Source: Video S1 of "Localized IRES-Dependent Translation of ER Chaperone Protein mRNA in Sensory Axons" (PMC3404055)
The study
The authors put two-reporter (bicistronic) mRNAs into dissociated dorsal root ganglion neurons from adult rats and use fluorescence recovery after photobleaching (FRAP) to ask how mRNAs are translated in distal axons.

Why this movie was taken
The live neuron carries a construct with mCherry as the first reading frame, the calreticulin 5'UTR between the frames, eGFP as the second, and a calreticulin 3'UTR for axonal targeting. Both reporters are myristoylated to limit diffusion. Only mCherry is shown, as an intensity spectrum with white brightest. The culture is in standard medium, without translation inhibitor. The white box marks the region photobleached at full laser power; the arrow marks the terminal axon where signal was measured. Single confocal view, 1 frame per min, printed clock 0 to 30 min; the caption gives 2 min before and 28 min after bleaching. Scale bar 50 µm.

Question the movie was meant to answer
What happens to mCherry signal in the distal axon after bleaching, where, and over what time?

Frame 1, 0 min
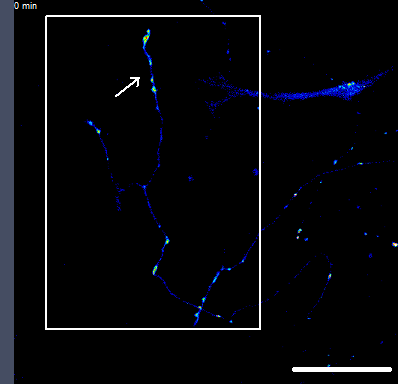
The terminal stretch of a sensory axon is at steady state before the bleach, holding mCherry from an mRNA whose calreticulin 3'UTR targets it to axons. No neuronal cell body is evident here. The axon runs as a thin shaft, forks, and ends in two distal branches. mCherry is concentrated in swellings along the shaft and at the arrowed tip, probably varicosities and a growth cone where membrane or reporter-carrying vesicles accumulate. The broad, faintly and diffusely labelled cell nearby looks non-neuronal, perhaps a Schwann or satellite cell, and its signal may be autofluorescence.

As the first reading frame, mCherry should be made by ordinary cap-dependent translation; eGFP, not shown, depends on whether the calreticulin 5'UTR can recruit ribosomes internally. Bleaching destroys existing fluorescence but should spare mRNA and ribosomes, so recovery could report new synthesis in the axon. Myristoylation ties the reporter to membrane, and the tip lies well over 100 µm along the axon from the box edge, so diffusion should refill it slowly. Fast vesicle transport could still cover that distance within minutes, so where signal returns first matters. This pre-bleach pattern shows only that reporter is present distally, not where it was made.

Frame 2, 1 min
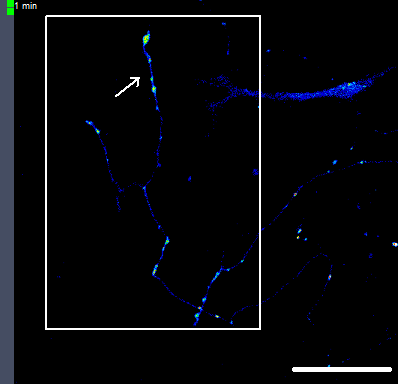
The axon is still unbleached and its mCherry distribution is essentially at steady state. Swellings along the shaft, both distal branches and the arrowed ending keep their positions. The peak at the tip is slightly lower, but one pair of frames cannot separate that from reporter shifting within the ending, focus or detector noise.

Most of the brightest deposits barely move in a minute, so much of the reporter is probably held in stationary membrane or organelles, though exchange between them would be invisible without a bleach. One small punctum now stands out on a shaft outside the box; it could be a transported vesicle, but a single appearance does not establish movement.

The shaft leading to the arrowed branch can be followed more continuously to a thin fibre entering from outside the box, which crosses a second labelled fibre. Unbleached mCherry upstream could therefore supply the terminal, and recovery will have to be judged against that source.

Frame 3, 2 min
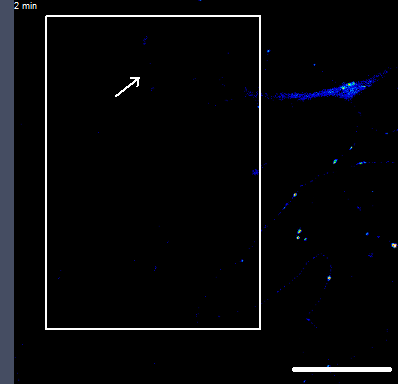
The bleach has destroyed nearly all the fluorescence of the mCherry already in the terminal axon, between clock 1 and 2 min. The shaft, fork and both branches fall to near background, while upstream fibres outside the box keep their bright puncta, so an unbleached source remains. The loss is too abrupt and too confined to the box to be degradation or transport. The nearby cell's processes fade inside the box too, which does not settle whether its signal is reporter or autofluorescence.

Faint remnants at the tip and at a swelling near the arrow keep their former positions, so the axon probably has not retracted, although most of it is now invisible. These remnants set the baseline for recovery. A punctum on the second fibre and patches near the box edge survive, so bleaching was less complete there.

In other work mCherry takes tens of minutes to mature, so early recovery could include protein made before the bleach but not yet fluorescent.

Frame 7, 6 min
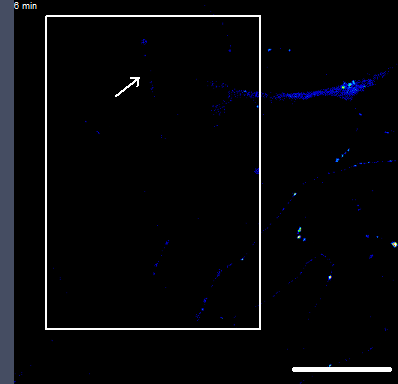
The terminal axon is beginning to regain mCherry, very faintly, in separate places. The arrowed ending holds about 5% of its starting signal, roughly twice what the bleach left. The stretch behind it and a piece of distant shaft also show more, at or near former swellings. The axon between them stays dark, but it was thin and dim before, so a similar fractional recovery there could fall below what the display shows. Patchiness therefore fits local synthesis or maturation without excluding supply along the shaft.

Recovery is proportionally higher nearer unbleached axon: about 9% in the distant shaft and 15% in the fibre feeding it, where a former swelling reappears. The second fibre regains about a fifth, including its short end beyond the crossing, so transport or diffusion probably contributes to both. Outside the box, one punctum moves about 13 µm in two minutes, then stalls; at that pace it would not reach the tip by now, though faster vesicles could go unseen.

The neighbouring cell's process refills from the edge inward, to about half its starting signal, suggesting a mobile fluorophore spreading inside it and weakening the autofluorescence reading.

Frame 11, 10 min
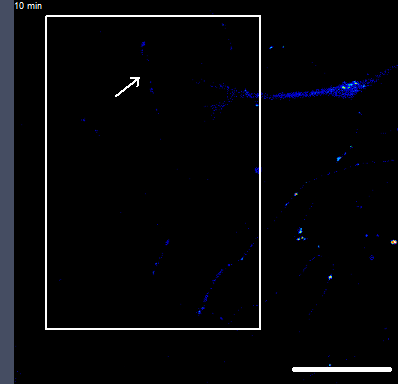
The terminal axon keeps its small regained pool of mCherry but adds little to it over these four minutes. The arrowed ending stays near 5–6% of its starting signal. It, the short stretch behind it, spots on the other branch and the distant piece of shaft stay labelled from minute to minute, so this is more than detector noise. No filling front or stream of puncta reaches the tip, but the dim shaft would show neither clearly, so synthesis, maturation and upstream supply all remain possible. The label at the arrowed ending lies 1–2 µm farther back, perhaps an early sign that the ending is withdrawing.

Upstream parts gain more. The fibre feeding this axon rises to about a quarter of its starting signal, and the second fibre becomes nearly continuous from the box edge inward; both connect to unbleached axon, which probably supplies them. The second fibre's end beyond the crossing reaches less far by 10 min.

Outside the box, one punctum leaves a stationary cluster and creeps about 8 µm by 10 min, while the brightest deposits stay put. Visible cargo is too slow to explain signal at the tip, though vesicles too dim or fast to follow remain possible.

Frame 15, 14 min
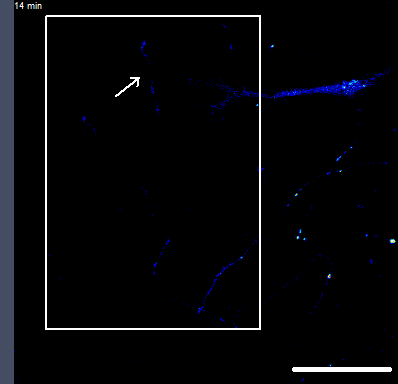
The arrowed terminal axon is now regaining mCherry more clearly than over the previous interval. Its ending nearly doubles, to about 10% of its starting signal. From clock 11 min onward the separate spots fill in, and by 14 min the ending and the stretch behind it are nearly a continuous line. The distant shaft piece strengthens too. All remains far dimmer than before the bleach.

The fibre feeding this axon also shows weak, broken signal beside the crossing and, for the first time, along the proximal shaft beyond it. These parts look fainter than the ending because they held less mCherry before; relative to their start they have regained as much or more, about 15% to 30%. Upstream supply is therefore likely there. At the ending, synthesis or maturation on the spot, probably inserted into local membrane, remains a good explanation, but brightness alone does not show it. The dark mid-shaft, dim from the start, does not decide between them.

The second fibre's end, which passed beyond the crossing, now reaches barely past it, and the fibre's sharp bend is straightening, so it is probably shortening under tension. Outside the box, a punctum creeps about 9 µm in four minutes along this fibre toward the box, too slowly to supply the arrowed tip.

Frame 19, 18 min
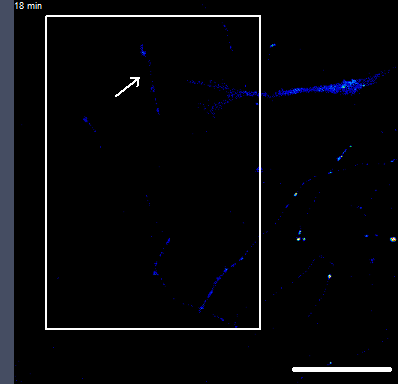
The arrowed ending is probably withdrawing while it holds its regained mCherry. Its signal dips at 15 min, recovers by 16 min and ends only slightly higher at 18 min, about 11% of its starting level. The brightest spot moves from the outer to the inner part of the ending, so the label's centre lies about 2 µm farther back, while deposits along the axon behind keep their places. That argues against drift of the whole field, though reporter shifting within the ending could contribute.

The clearer gain is farther upstream, where faint dots now extend the distant shaft piece back toward the crossing with the second fibre. Probably this shaft receives reporter from its own feeding fibre, which also remains labelled, alongside synthesis or maturation in place.

The second fibre is nearly continuous across the box edge. Its signal stops at the crossing because its end, which lay beyond, has drawn back to that point, and its former bend is almost straight; the two axons cross rather than join.

Much of the mid-shaft stays dark, so no visible front links upstream supply to the tip, though a dim one could be missed. Outside the box, the creeping punctum probably advances only another 5 µm.

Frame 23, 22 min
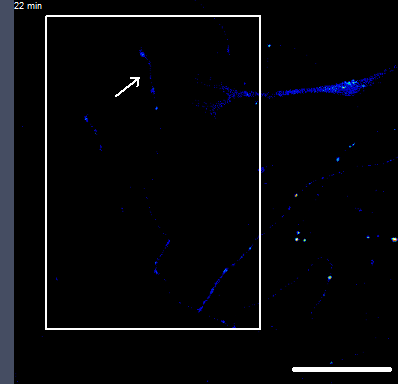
The terminal axon keeps regaining mCherry, mainly behind the arrowed ending and in the other branch. The ending itself is nearly level at about 12% of its starting signal, but the nearer deposit behind it and the end of the other branch each gain roughly half over these four minutes, so reporter there is more abundant as well as more punctate. The spot farther behind sharpens from 20 min but stays put, and the ending is more compact by 22 min, with its label about 1 µm farther back. Reporter may be collecting in membrane-rich varicosities.

Sparse dots span much of the mid-shaft at 22 min. They lie on the former axon and come and go from minute to minute, as expected of a thin axon whose signal is near the display floor. The ending may therefore be less isolated from upstream supply than dark gaps suggest; when dots become visible does not tell when reporter arrived. Synthesis or maturation in the distal axon remains possible beside such supply.

In the second fibre, a punctum holds still until 20 min, then apparently moves about 6 µm back toward the box edge by 22 min. If it is one vesicle, visible cargo is not all heading inward.

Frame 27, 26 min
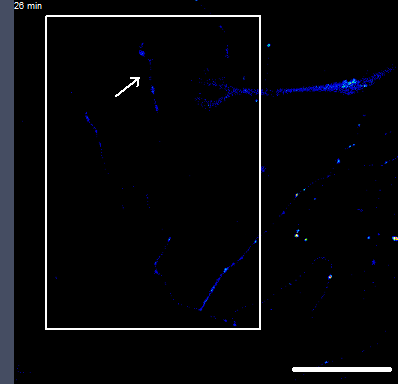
The terminal axon is still gaining mCherry slowly, in both branches. The deposits behind the arrowed ending strengthen, most clearly at 24 and 25 min, while the ending itself holds about level. The other branch rises by about a fifth, and at 25 and 26 min it turns from separate spots into a nearly continuous line running from its end back toward the fork. That pattern fits synthesis or maturation within distal axon, although reporter redistributing along the branch or arriving from upstream could give it too.

The mid-shaft remains sparse, but its dots reappear at the same places, on the shaft below the fork and on the arrowed arm, rather than vanishing, so a thin, weakly labelled axon probably links the shaft to both branches. The proximal shaft stays labelled without clear net gain. The second fibre, which only crosses it, stays nearly continuous, with its end still drawn back to the crossing.

On that fibre's unbleached part, one punctum advances about 11 µm toward the box, while the earlier outbound punctum moves roughly 4 µm farther back by 24 min, then pauses at the edge. Cargo therefore probably moves both ways, too slowly in the visible cases to account for signal at the arrowed tip.

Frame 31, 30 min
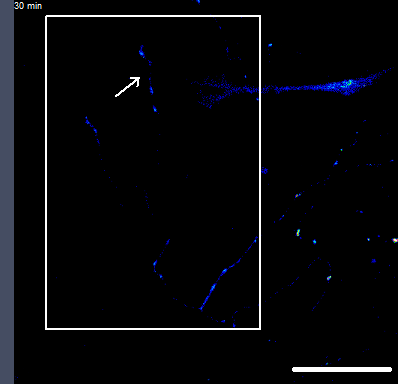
The terminal axon ends the movie with more mCherry in both branches, about 28 min after the bleach. The arrowed tip swelling stays near 12% of its starting signal until 28 min, then brightens at 29 and 30 min to about 17%. The two deposits behind it keep their positions but do not share the jump: one drops back at 29 min and the other rises gradually. Reporter may be building up at the ending, though refocusing could produce so late a rise. The other branch looks spottier by 29 min, yet its total signal keeps rising, to about a third of its starting level.

Mid-shaft remains sparse, while the second fibre stays continuous at about two thirds of its start. Outside the box, one punctum creeps about 3 µm to a stationary deposit and another about 5 µm from its cluster, again too slow to supply the tip.

Recovery is partial and patchy, and in proportion greatest nearest unbleached axon: the feeding fibre regains over 40%, the shaft about 20% to 30%, the arrowed tip least among the bright sites. That is compatible with local, probably cap-dependent synthesis plus supply from upstream; only comparison with a translation inhibitor could separate synthesis from maturation or unseen transport.

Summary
A sensory axon keeps a membrane-tied mCherry reporter far from its cell body, in swellings and branch endings. Local translation, maturation of existing protein, and transport from upstream could all supply it. At 0–1 min the shaft, its branches and the arrowed ending are labelled. By 2 min bleaching has removed nearly all of this, while fibres outside the box stay bright. By 6 min faint mCherry returns at separate places, including the arrowed ending, and by 14 min that ending is a nearly continuous line. It then gains slowly and brightens at 29–30 min, still well below its starting level; the other branch rises steadily to about a third of its start. Mid-shaft, dim from the start, stays sparse throughout. The fibre feeding this axon and a second fibre that crosses it, both continuous with unbleached axon, recover proportionally more, probably helped by transport or diffusion.

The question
In standard medium, mCherry at the arrowed ending falls to about 3% of its starting signal, then recovers to roughly 5% by 6 min, 10% by 14 min and 17% by 30 min (approximate, from the displayed intensity scale). No filling front or visible vesicle stream reaches the tip, but recovery is higher near unbleached axon, and the dim mid-shaft could hide a weak supply. Alone, then, this movie shows recovery, not its cause. In the paper's inhibitor movie (Video S2, anisomycin), an ending at a similar distance never regains 2%, while axon nearer the box edge regains about 10% and a punctum enters there. The comparison supports local, probably cap-dependent synthesis at the ending, with transport adding to recovery upstream. It is one axon each, bleached to different depths; transport changes, maturation and focus are not fully excluded, and eGFP is not shown.

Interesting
1. The arrowed ending draws back about 7 µm, mostly between 4 and 20 min, while deposits just behind it and the other branch's end keep their places. The axon behind the tip bends more sharply. It could be branch-specific retraction, spontaneous or light-induced. Moderately sure, because dim label may hide the true end. Test: transmitted light or a far-red membrane dye, with mock-bleached axons.

2. The second fibre's short end beyond the crossing reappears faintly by 4–6 min, then draws back to the crossing by about 18 min, as the fibre's sharp bend straightens. Losing an attachment at the bend or the end could let a fibre under tension shorten. Moderate confidence in the withdrawal, low in its cause. Test: the same membrane dye, with adhesion-site imaging.

3. The neighbouring cell's process refills from the box edge, to about half its starting signal by 6 min and almost all by 30 min, much faster and more evenly than the axon. It may contain reporter or another mobile fluorophore. Sure of refilling, unsure of identity. Test: glial and neuronal markers, untransfected cultures for autofluorescence, and FRAP with translation inhibitor.

